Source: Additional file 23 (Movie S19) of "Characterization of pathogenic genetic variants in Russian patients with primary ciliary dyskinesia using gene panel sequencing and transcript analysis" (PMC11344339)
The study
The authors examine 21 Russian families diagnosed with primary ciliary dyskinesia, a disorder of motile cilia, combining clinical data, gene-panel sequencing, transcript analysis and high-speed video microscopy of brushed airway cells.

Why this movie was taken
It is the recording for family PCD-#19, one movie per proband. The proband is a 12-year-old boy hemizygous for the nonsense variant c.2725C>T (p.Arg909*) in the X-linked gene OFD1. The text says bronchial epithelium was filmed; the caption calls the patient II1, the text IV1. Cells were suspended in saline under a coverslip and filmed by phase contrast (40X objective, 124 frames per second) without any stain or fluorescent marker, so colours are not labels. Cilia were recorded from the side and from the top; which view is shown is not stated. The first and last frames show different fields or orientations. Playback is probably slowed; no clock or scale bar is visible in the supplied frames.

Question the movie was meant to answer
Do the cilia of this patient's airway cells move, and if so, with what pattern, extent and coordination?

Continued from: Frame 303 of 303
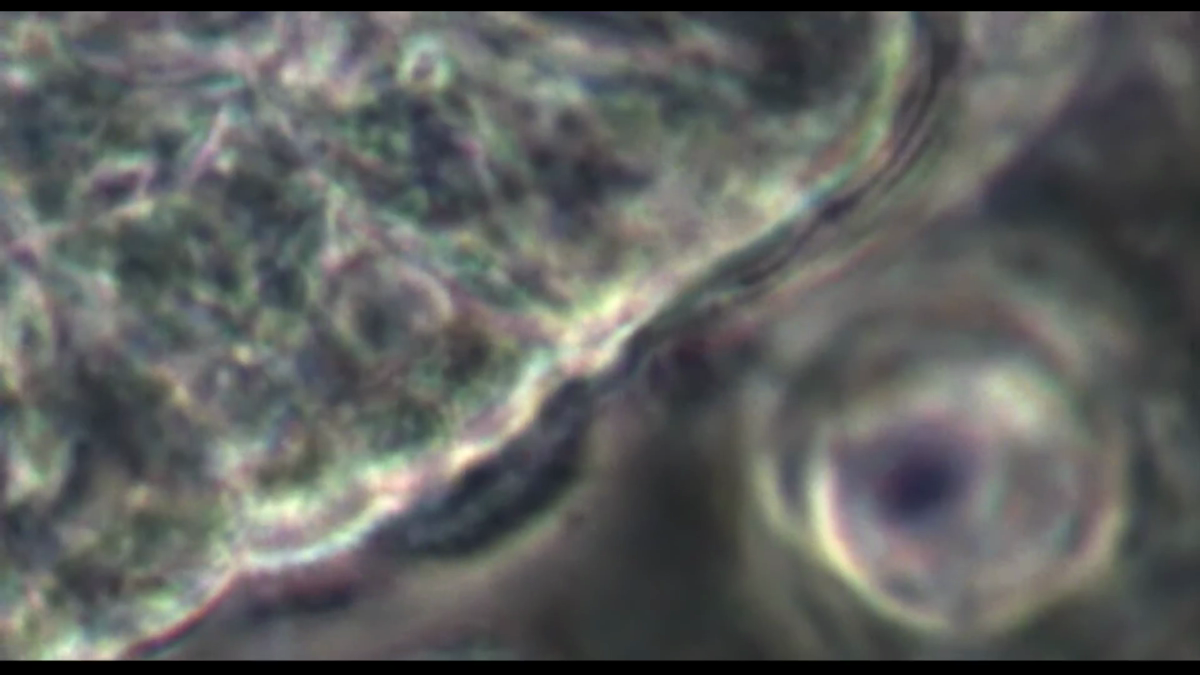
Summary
Multiciliated airway cells move mucus when dynein bends many cilia anchored to docked, aligned basal bodies. In other cells, OFD1 works at the distal centriole and supports that docking (PMC9484695); this boy has no normal copy. Other boys with late OFD1 truncations had normal axonemes on electron microscopy, and longer cilia have been reported (PMC11329306).

If each movie frame is one camera frame, the recording covers about 2.4 s. In the first field (frames 1–152, about 1.2 s), cilia beat beside the middle cells, in the gap facing the round body and at the far end of the sheet, with a quieter stretch between. Patterns returned every 9–10 frames. The middle cilia stood up, swept down along the border and stood again.

In the second field (frames 153–303, about 1.2 s), a tuft extended along the border and rounded up about every 10 frames. A strip of cilia beyond the lens-shaped cushion rose and flattened in time with it, and a small particle swung back and forth once per beat, without net travel. The cushion kept its outline while its inner streaks shifted at the same pace. The rhythm neither stopped nor clearly changed, although swing size varied.

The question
Largely answered for movement. The cilia beat, at about 12–14 Hz in the first field and about 12.4 Hz in the second if no camera frames were dropped. This is near healthy nasal means of 10.1 and 12.8 Hz (PMC7545929), although temperature and site may differ. The pattern is wide bending with curling, not immotility or stiff flicker; power and recovery strokes could not be assigned. Motion is extensive but uneven, and halo, focus and brushing damage may explain the quiet stretches. Coordination is good within patches: the tuft and the strip beyond the cushion stayed in step with a fixed offset. In the first field, timing drifted at the far end, and I could not establish a metachronal wave along the sheet. The frames show neither OFD1 loss nor a basal-body fault, and there is no healthy control.

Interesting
1. Beating is near-normal in rate in a patient with PCD (both fields). A normal rate does not exclude a defect: stroke direction, cilium number or length could still impair transport. Confidence: high for the rhythm, low for the cause. Test: stain basal bodies and axonemes, and measure cilium length, in regrown air–liquid interface cultures with and without OFD1 rescue.

2. The particle swings parallel to the border in time with the tuft, lagging it slightly, but goes nowhere (frames 153–303). Weakly directed strokes could stir without transporting; a mucus tether is at least as likely. Confidence: high for the coupling, low for the cause. Test: track many free beads and map basal-foot orientation.

3. The cushion holds its outline while its inner streaks shift with the beat (frames 153–303). It could be cilia beating under mucus, matted cilia, or a bleb shaken by its neighbours. Confidence: high for the rhythm, low for identity. Test: wash with a mucolytic and refilm, then use acetylated-tubulin staining or electron microscopy.

4. A defocused object farther out bobs at about 11 Hz and falls a full cycle behind the tuft in about 1 s (frames 153–303). Different regions of this sample may beat at different rates. Confidence: moderate for the rate difference, low for cause. Test: map beat frequency and phase over the whole cluster at several focal depths.

